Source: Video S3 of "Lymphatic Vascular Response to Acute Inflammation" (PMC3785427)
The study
The authors induce an acute skin hypersensitivity reaction (CHS) in wild-type C57B/6 mice by sensitising the skin with oxazolone and later applying it again. They study lymphatic endothelial cells, tissue growth factors and lymph transport before and after the reaction, using near-infrared fluorescence imaging of living mice for transport.

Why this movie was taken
It is one of a set comparing lymph transport before treatment, at days 3 and 7, and on the untreated side. The text cites this one for day 7 after oxazolone was applied to the right thigh; the caption itself gives neither day nor side, but the treated side is implied. The anaesthetised mouse received the dye ICG in the skin at the base of the tail. Green is pseudo-colour for ICG fluorescence, which marks dye-laden lymph. Single panel, head up; the inguinal lymph node (LN) is labelled. The vessel analysed in the study runs from the inguinal towards the axillary lymph node (not labelled). Exposure 200 ms; the printed clock runs 0 to 54.30 s over 201 frames, about 0.27 s per frame. Scale bar labelled cm.

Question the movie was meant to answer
How does dye-laden lymph move along the conducting vessel at this stage, in which direction or directions and how often?

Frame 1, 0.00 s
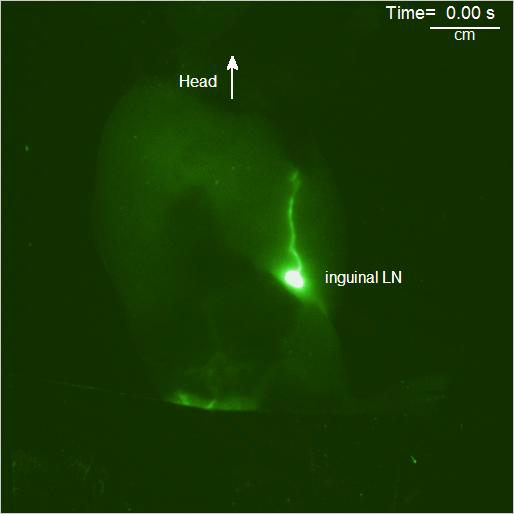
The lymphatic system has already carried ICG from the skin at the tail base into the inguinal node and out into the collecting vessel beyond it, which normally conducts lymph headward to the axillary node. In such collectors generally, initial lymphatics take up fluid and protein (ICG binds albumin), smooth muscle contracts rhythmically in segments called lymphangions, and one-way valves oppose return of each stroke. Inflammation can disturb this pump: in other work, nitric oxide made by macrophages and lymphatic endothelium weakens contraction (PMC6854801), and dilated vessels may leak backward through valves. The recording, implied to be day 7 after oxazolone on this side, tests whether lymph travels as discrete packets, which way, and how often.

At this moment the node holds so much dye that it saturates, so changes inside it will be hard to read. The collector can be followed for about 1.4 cm headward, but it is unevenly loaded: the mid-vessel lymphangions carry roughly twice the signal of the stretch just short of the tip. Its signal ends in a faint, forked patch well short of where the axillary node should lie; lymph may not have advanced farther, or the vessel may dive deeper, where tissue scatters its light. One frame shows filling, but neither contraction nor direction.

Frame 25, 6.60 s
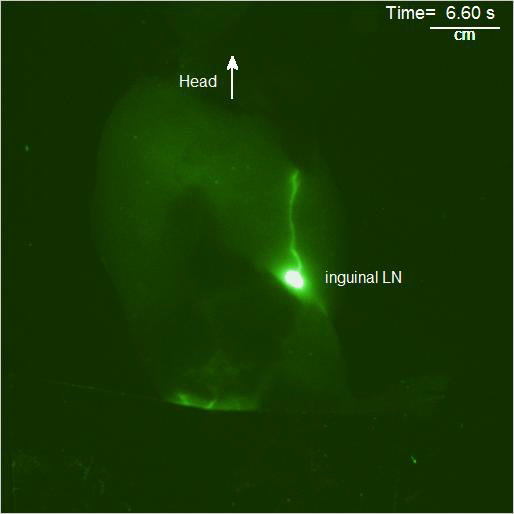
The collector pumps one packet of lymph headward, then begins to refill from its node end. In the first second the stretch next to the node dims while dye concentrates in a short, bright mid-vessel segment. By about 2 s that segment has dimmed and the far portion has brightened, so lymph covered roughly half a centimetre at a few millimetres per second. Emptying passes from the node side toward the head, which fits lymphangions contracting in sequence with valves directing the stroke forward, although the walls themselves are not resolved.

The mid-vessel is faintest between about 3 and 4.5 s and is still thin now. The stretch between node and bend recovers first and most, from about 4.5 s, so the relaxing vessel is probably drawing fresh lymph out of the node, while the far end keeps its load. The far end has brightened without the visible vessel lengthening, so lymph does reach it; whether it pools there or continues through a deeper vessel is unresolved.

The whole flank also jerks briefly at 0.27, 2.41 and 4.60 s, displacing node and far end and returning within a frame. This steady beat of about 2.2 s is most likely breathing, slow for a mouse and probably a sign of deep anaesthesia. The packet's advance from about 0.5 to 2 s falls in still tissue, which favours lymphatic muscle as its driver.

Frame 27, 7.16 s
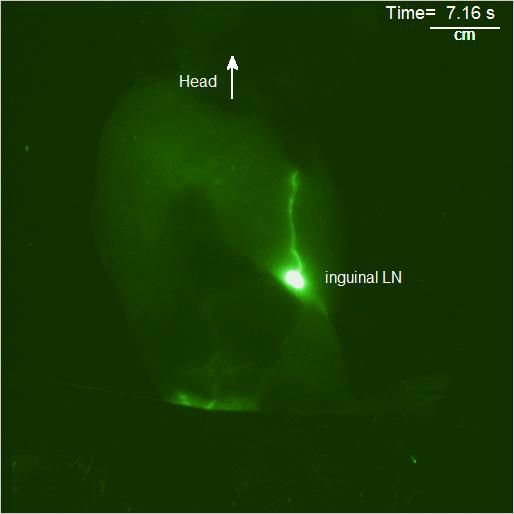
The mouse takes another breath, and the movement briefly distorts the body wall carrying the collector. At 6.89 s, 2.3 s after the last one, the inguinal node shifts by about 0.6 mm one way while the far end of the vessel swings the other way, so the vessel straightens and tilts. Within another 0.3 s both are back in place. Such a fast, reversible, regularly repeated displacement of the whole flank fits a respiratory stroke under anaesthesia far better than lymphatic muscle, which would shift dye along a stationary vessel. The broad, soft far end at that moment is probably motion or defocus, not swelling.

When the tissue settles, the far end holds clearly less dye, while the stretch about two-thirds of the way from the node and the mid-vessel behind it hold more. Lymph has probably begun to slip back from the full far end into the empty lymphangions on its node side. The breath may have helped to push it, but the earlier breaths moved no comparable amount, so the relaxed mid-vessel and an imperfectly closed valve are likelier causes. One settled frame cannot prove the direction.

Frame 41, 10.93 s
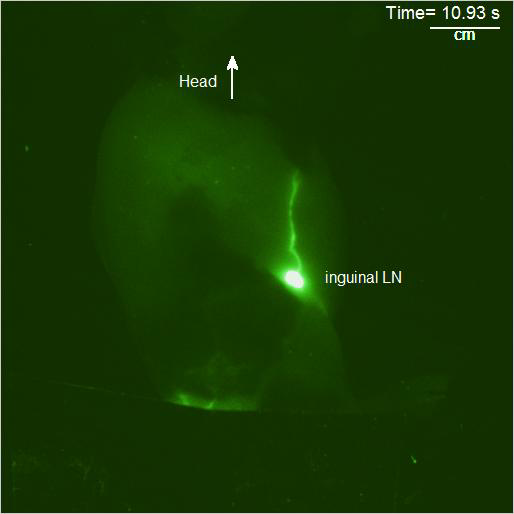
The collector first lets lymph run backward toward the inguinal node, then starts a new contraction. From 7.2 to about 8.8 s the far stretch and the tip lose about half their dye while the mid-vessel fills in order from its headward end, so a filling front travels toward the node at roughly 3 mm per second. Backflow through imperfect valves explains that order best, perhaps because inflammation has dilated the wall. Dye in the visible vessel rises overall and the stretch next to the node brightens too, so fresh lymph must also enter from the node; some tip lymph may meanwhile have drained headward.

The mid-vessel then stays full until about 10.1 s. From 10.4 s it begins to empty about two-thirds of the way from the node, and by 10.93 s the far stretch has nearly doubled its dye while a bright segment has formed just beyond the bend. Lymphatic muscle has probably squeezed a full mid-vessel lymphangion in both directions, headward into the far stretch and nodeward toward the bend, although the stretch next to the node dims slightly and may have fed that segment as well.

The mouse breathes at about 9.05 s, but the new stroke starts more than a second later in still tissue, so muscle is the likelier driver.

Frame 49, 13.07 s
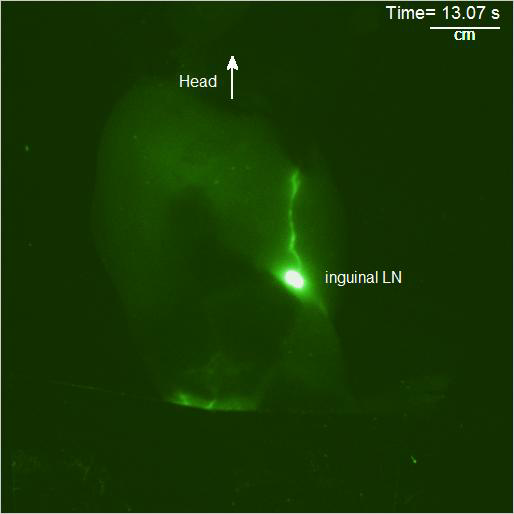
The collector completes the contraction that began near 10.4 s. By about 12 s the mid-vessel is thin and dim and the far stretch is full; the forked tip goes on brightening to 13.07 s, so the headward part of the stroke keeps delivering lymph. The mouse breathes at 11.19 s, on its 2.2-s rhythm, but the far stretch had already begun to fill half a second earlier in still tissue. The breath may have helped the stroke; it did not start it.

The bright segment just beyond the bend is at its fullest around 11 to 11.7 s and then fades slowly, while the stretch between bend and node also dims. That segment holds lymph caught between the emptied mid-vessel and the node, pushed there from the mid-vessel, from the node side, or from both. The stroke therefore moved lymph headward, but probably at the cost of some nodeward displacement. Lymph again reaches the far end without visibly passing beyond it.

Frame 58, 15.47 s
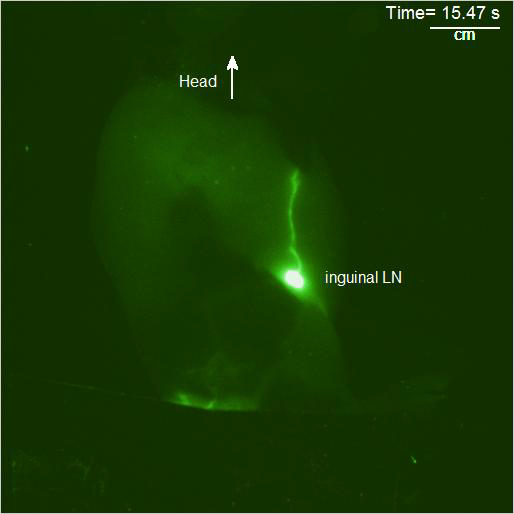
The relaxing collector draws its reserve of lymph headward. The bright segment just beyond the bend fades steadily from about 12.8 s to 15 s, and over the same period the thin, beaded mid-vessel ahead of it fills into a continuous column. The dye lost from the segment and the bend is about what the mid-vessel gains, so the reserve has probably run forward into the lymphangion that has just contracted and is now relaxing. The far stretch keeps its load, which argues against it as the source.

The stretch between the inguinal node and the bend brightens from about 14 s, most likely as fresh lymph leaves the node, although the saturated node cannot confirm this. The mouse breathes at 13.33 s, but the transfer begins before that and continues for two seconds afterwards, so breathing is unlikely to drive it. This slow forward filling differs from the backward front that filled the same stretch after the first packet: the vessel can refill from either end.

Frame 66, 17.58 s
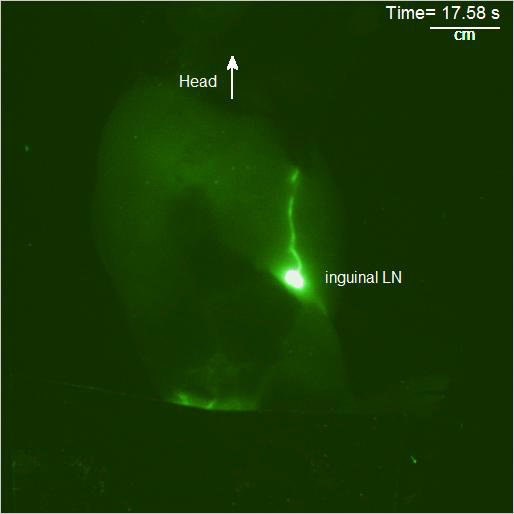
A lymphangion just short of the collector's far end empties on its own, leaving a gap of roughly 1.5 mm between the small, still-bright tip and the rest of the vessel. The mouse breathes at 15.75 s, in step with its 2.2-s rhythm. By 16.27 s the flank is back in place and this stretch has lost nearly half its dye; it fades further in still tissue to less than half of its earlier level by 17.58 s. None of the earlier breaths emptied this stretch so completely, and the fading outlasts the movement, so the muscle there has probably contracted.

It does so about five seconds after the mid-vessel stroke, while the mid-vessel stays relaxed and full, so neighbouring lymphangions are not tightly coupled here. The direction is mixed or unresolved: the tip gains about a tenth for a second, the stretch nodeward of the gap gains slightly as well, and both gains are smaller than the loss. Some lymph probably went on into a deeper, unseen vessel, while part of the nodeward gain may be continued filling from the node.

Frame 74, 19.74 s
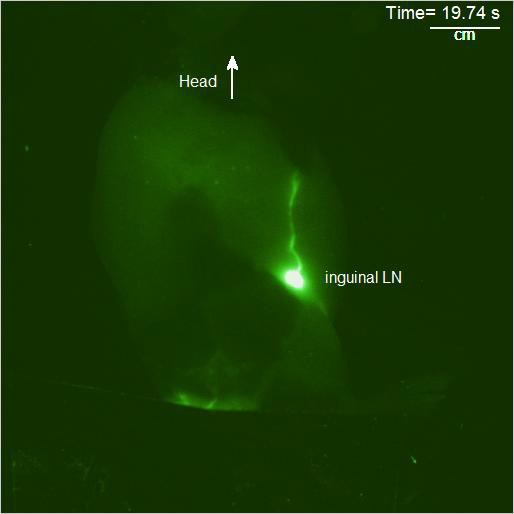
The mid-vessel contracts again and sends a second clear packet headward, after the weaker two-way stroke near 11 s. By 18.1 s the mid-vessel is dimming fast and dye gathers in a short, bright segment about two-thirds of the way from the node, with the emptied far lymphangion still a gap ahead of it. The gap half refills by about 18.9 s, while the bright segment barely loses dye and the tip fades. Lymph is therefore entering either through the bright segment from the contracting mid-vessel, or backward from the tip, or both. From 19.2 s the segment itself discharges, and by 19.74 s the far stretch is full: this part is a plain headward advance of roughly 2 mm in less than a second.

The far lymphangion has probably relaxed and accepted lymph as the one behind it contracted. The tip has lost about half its dye, so lymph there either drained on headward or fell back to help fill the gap. A breath at 17.85 s comes just as the mid-vessel starts to empty and may have helped, but the transfer continues in still tissue, which favours muscle pumping. The segment beyond the bend stays filled, probably as reserve.

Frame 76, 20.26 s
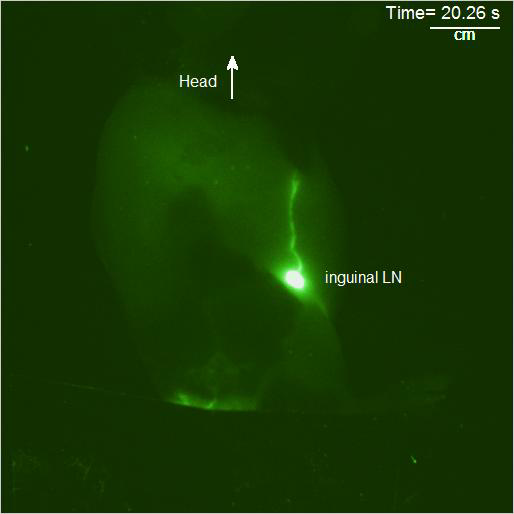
The second packet settles in the collector's far stretch, and the emptied mid-vessel starts to refill behind it. The mouse breathes at 19.99 s, on its steady 2.2-s rhythm, displacing the inguinal node and far end in the familiar way, and by 20.26 s the flank is back in place. The far stretch is a little fuller after the breath and the segment two-thirds of the way along a little emptier, so the last of the packet has gone forward without obvious backflow or a longer visible vessel.

The mid-vessel brightens first at its node end, next to the reserve beyond the bend, which becomes slightly less distinct. Reserve lymph is therefore probably moving headward into the relaxing lymphangion. This is filling rather than a stroke, and I would not count it as a packet.

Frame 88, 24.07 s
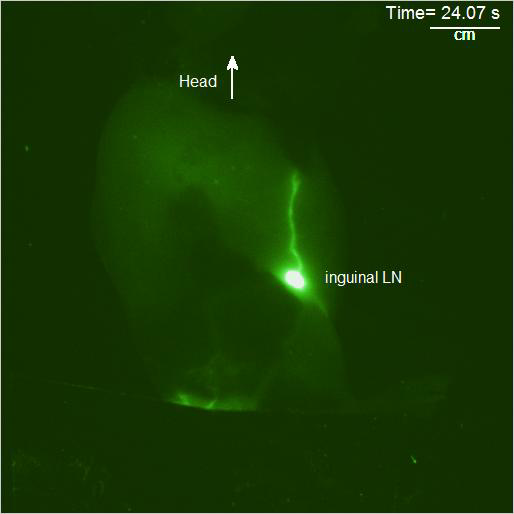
The collector refills after its second packet and launches no new stroke. The mid-vessel fills in order from its node end: the part just ahead of the reserve is full by about 20.6 s, and the filling edge then moves headward to reach the far half by about 21.5 s, at roughly 2 mm per second. At this stage the far stretch keeps its load, so lymph is coming forward from the reserve beyond the bend, which dims slightly at first, and then from the node, whose adjoining stretch brightens steadily to 24.07 s. Filling is thus forward this time, unlike the backward front that followed the first packet.

The forked tip also regains a little dye, although it remains fainter than the column behind it. The mouse breathes at 22.08 s, 2.1 s after the last breath, and filling looks similar before and after, so a breath alone does not launch a packet. The loaded vessel may now be primed for another stroke.

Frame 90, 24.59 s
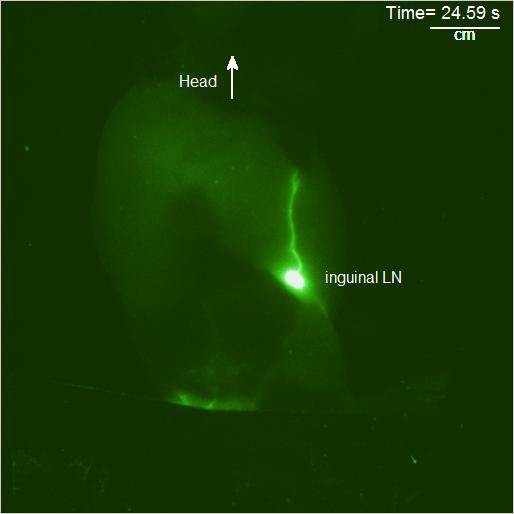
The mouse breathes again, and the loaded collector holds its lymph through the movement. At 24.32 s the inguinal node and the vessel's far end are displaced in opposite directions, straightening the vessel as before, and by 24.59 s both are back in place. This is the twelfth such movement so far, all about 2.2 s apart, so the breathing rhythm is steady at roughly 27 per minute, slow for a mouse and probably a sign of deep anaesthesia.

Once the flank settles, dye still fills the collector almost evenly from the bend to the forked tip, with no emptied segment and no new bright one. The breath therefore moved no resolvable amount of lymph in either direction, even through a well-filled vessel. The next stroke probably depends on the lymphatic muscle's own contraction, which has not visibly begun.

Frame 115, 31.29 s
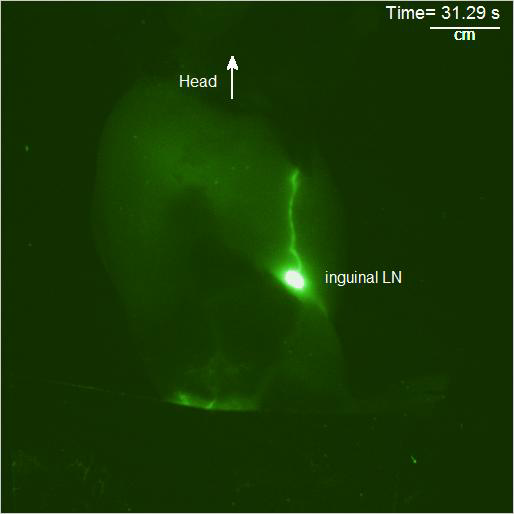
The loaded collector contracts, and this time the stretch just short of the tip goes first. Lymph still fills the vessel evenly to 26.73 s. By 27.3 to 27.5 s the far stretch is dimming while the tip brightens, so that lymphangion empties mainly headward; a bead two-thirds of the way along brightens too, so a smaller share probably goes toward the node. The mid-vessel follows over the next second or two, narrowing into a chain of beads separated by dim gaps. Contraction has thus spread from the head side toward the node. Such order need not reverse flow: in isolated rat collectors contraction waves often run against lymph flow (PMC12148206).

The beads hold their positions through 29.13 s, so they are not travelling packets; they are probably lymph left in the wider pockets around valves, or between constricted segments. The part between node and bend fades as well from about 27.5 s, which gives no support to large backflow toward the node. By 31.29 s the far stretch and the gaps have largely refilled, though the vessel remains thinner than before, as expected if the muscle is relaxing.

Breaths at 26.46, 28.85 and 31.02 s keep their rhythm and do not match the contraction's course. The contraction begins roughly 9 s after the second packet.

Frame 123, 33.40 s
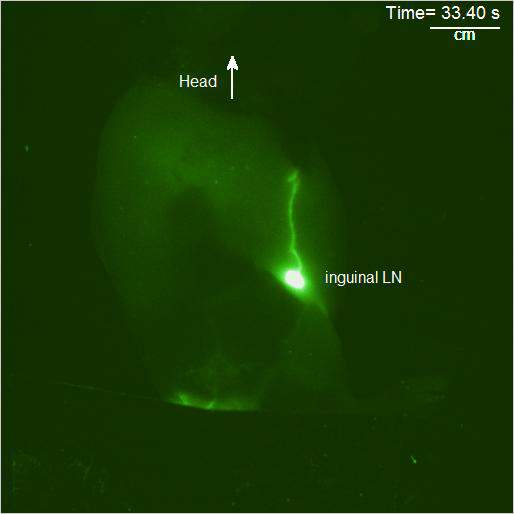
The collector continues its slow refill and launches no packet. From 31.29 to 32.60 s the faint beading left by the last contraction smooths out, and lymph forms a more continuous, slightly brighter column from the bend through the mid-vessel. No bright front travels along it, so the lymphangions are probably still relaxing and filling, from the node, from lymph left in the vessel, or from both. Filling remains modest about 5 s after the beaded contraction, which suggests slow relaxation or limited inflow.

The forked tip starts to thin and dim at about 32.3 s, before the breath at 33.13 s, so the movement is not the cause; a little tip lymph has probably gone deeper or slipped back. The breath displaces node and far end in opposite directions, with both back by 33.40 s, and leaves the mid-vessel's filling intact, so I would not count it as transport.

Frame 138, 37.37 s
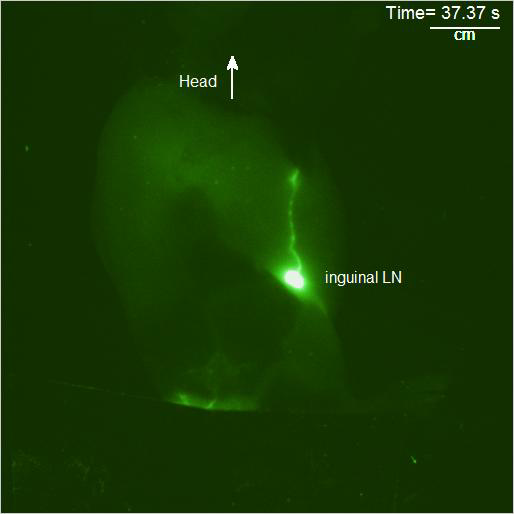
The collector contracts again along most of its length and passes lymph headward from segment to segment. Until about 35.2 s lymph fills it continuously. The stretch from node to bend starts to dim first, by about 35.8 s, and the mid-vessel narrows into beads by 36.01 to 36.6 s while the stretch just short of the tip briefly fills. That stretch then empties in its turn, losing about two-fifths of its dye by 37.37 s, and the tip brightens to a compact patch. Emptying therefore sweeps from the node side to the far end in under two seconds, each segment filling before it empties, which is what valves directing a forward stroke would produce.

The whole visible vessel ends about a fifth poorer in dye, so some lymph has probably left through the unseen vessel beyond the tip, although a return into the saturated node could be hidden. The beads stay in place and again probably mark lymph held at valves or between constricted segments.

The mouse breathes at 35.49 s, but the sweep continues after the flank settles, so muscle is the likelier driver. This contraction follows the last by about 8 to 9 s.

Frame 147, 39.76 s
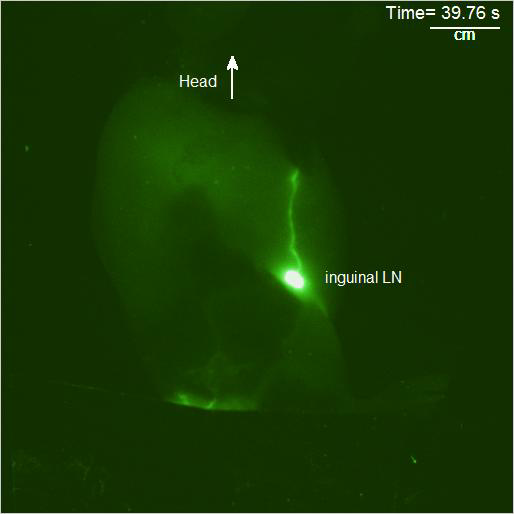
The collector relaxes and refills after its latest contraction. At 38.17 s lymph still sits in beads along a narrow mid-vessel, but by 38.70 s the dim gaps are filling, and by 39.76 s a thin, continuous column runs from the bend to the forked tip. The gaps fill together, with no bright front travelling along the vessel, so several lymphangions are probably relaxing at about the same time.

The source of this lymph is unclear. The stretch just short of the tip fills as the compact patch there becomes longer and less rounded, so some lymph may have slipped back toward the node; inflow from the node side would look similar. The forward stroke I favoured may therefore have been only partly retained.

The mouse breathes at 37.65 s, about 2.2 s after the last breath, which fits the rhythm. Beads survive that movement and fade later in still tissue, so muscle relaxation explains the refill better than breathing does.

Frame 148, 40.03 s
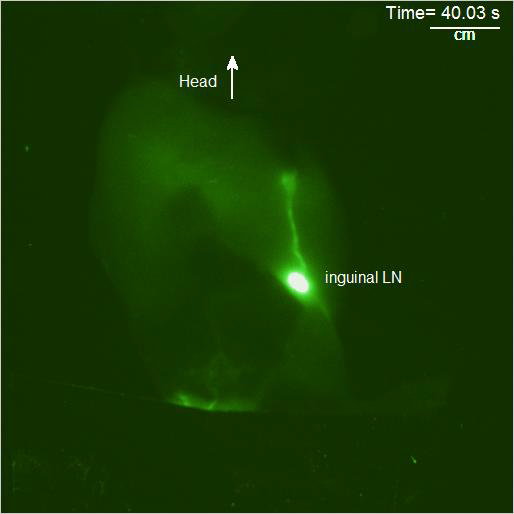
The mouse breathes again, and the collector shows no pumping that can be separated from this movement. Between 39.76 and 40.03 s the inguinal node moves by about 0.6 mm, while the vessel's far end swings nearly a millimetre the opposite way, so the vessel tilts and its bend partly straightens. This breath follows the last by about 2.4 s, which matches the roughly 2.2-s rhythm to within one frame.

Lymph still forms a thin, continuous column from the bend to the far end, so the refill after the last contraction appears to survive the movement so far. The broad, soft patch at the tip resembles those seen during earlier breaths and is probably blur or a change in tissue angle, not newly arrived lymph or a swollen lymphangion. Whether the breath shifts a little lymph either way can be judged only once the flank settles.

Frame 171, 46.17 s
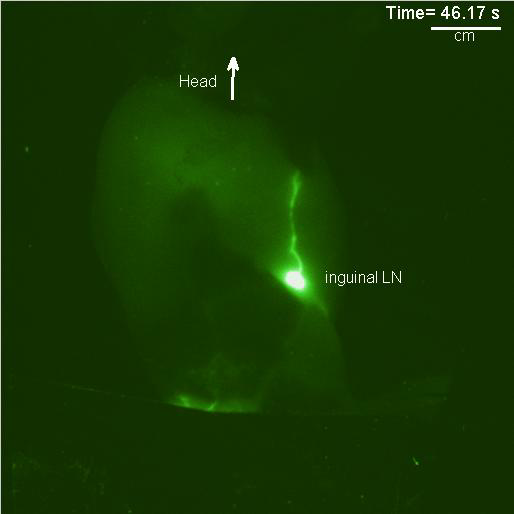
The collector finishes refilling and begins another contraction, nearly 10 s after the last. From 41 to 45 s the lymphangions are probably relaxed and loading: the mid-vessel, the far stretch and especially the part next to the node all gain dye in a continuous column. The forked tip does the opposite and loses more than half of its dye by about 43.5 s, mostly between 41.4 and 43 s. The far stretch gains too little to account for that, so the tip has probably drained headward, with some slipping back possible.

From about 45.1 s the mid-vessel narrows, and by 46.17 s it has lost nearly half its dye, while the stretch just short of the tip is brighter and a bright bead sits just beyond the bend. Lymphatic muscle is squeezing the mid-vessel, and dye now lies on both sides of the emptied part. The far stretch and tip gain most, which favours headward ejection, while the bead near the bend could be lymph held at a valve or pushed back.

Mid-vessel beats near 1, 11, 18, 28, 36 and 45 s suggest a fairly regular pacemaker of six or seven per minute, with stroke strength varying more than timing. Breaths at 41.93 and 44.32 s keep their own faster rhythm.

The tip narrowed again once the flank settled at 40.28 s, so its broad patch during the breath was not swelling.

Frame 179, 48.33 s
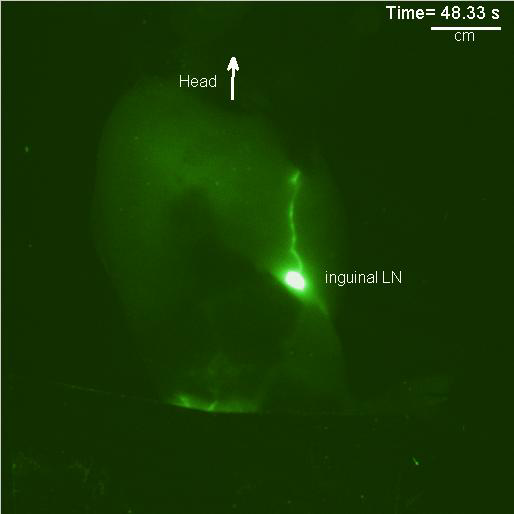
The contraction spreads to the far end of the collector: after the mid-vessel squeeze, lymphatic muscle now empties the stretch just short of the tip. That stretch is full at 46.7 s, starts to narrow by about 47.2 s and has lost more than half its dye by 48.33 s. The same order, mid-vessel before far stretch, was seen near 36 to 37 s.

The ejected lymph goes both ways. The tip brightens by more than half as the far stretch empties, so part of the stroke is delivered headward. At the same time the mid-vessel refills from its dim state, most strongly in the part nearest the emptying stretch. The bead beyond the bend and the part next to the node also lose dye and have probably run forward into the relaxing mid-vessel, but their loss seems too small to supply all of its gain, so partial backflow through a leaky valve is likely as well.

The mouse breathes at 46.43 s, on its 2.2-s rhythm, but the far stretch empties later, in still tissue.

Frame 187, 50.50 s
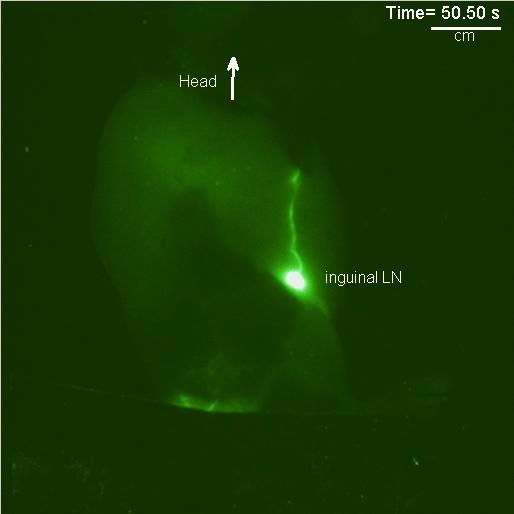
The collector relaxes after its latest contraction, mid-vessel first. The mid-vessel finishes filling by about 49 s and its beads merge into a continuous column, which is smoother by 50.50 s and then gains little. The stretch just short of the tip, the last to empty, remains thin and almost unrefilled, so the lymphangions probably relax in the order they contracted.

The short stretch between node and bend dips as the mid-vessel finishes filling and recovers from about 49 s. Together with the still-faint far stretch and a tip that keeps its dye, this favours inflow from the node side over backflow from the tip at this stage. Leakage from within the mid-vessel back toward the node cannot be excluded, because no bright front travels either way.

The mouse breathes at 48.59 s, 2.2 s after the last breath, briefly broadening the tip's image. The mid-vessel was already filling before it, so breathing is unlikely to drive the refill.

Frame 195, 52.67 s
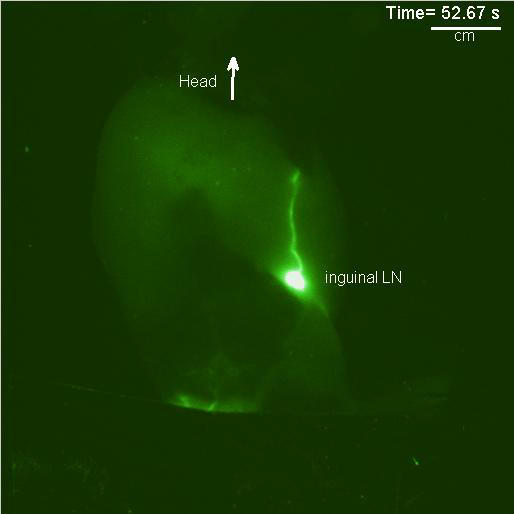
The collector goes on refilling, mainly from its node end. The stretch between node and bend gains the most from 50.50 to 52.67 s, the segment beyond the bend brightens too, and the part two-thirds of the way along fills as well. The stretch just short of the tip, the last to empty, thickens only slightly and is still the thinnest part of an otherwise continuous column. This order supports the idea that lymphangions relax in the sequence they contracted, with the far one slowest.

The mid-vessel keeps its filling and the tip keeps its dye meanwhile, so fresh lymph from the node is the likeliest source and backflow from the tip is not supported here. No bright front travels along the vessel.

The mouse breathes at 50.76 s, again 2.2 s after the last breath, but most of the filling follows in still tissue. At the 9-to-10-s rhythm the next contraction would fall near 55 s, probably just after the recording ends.

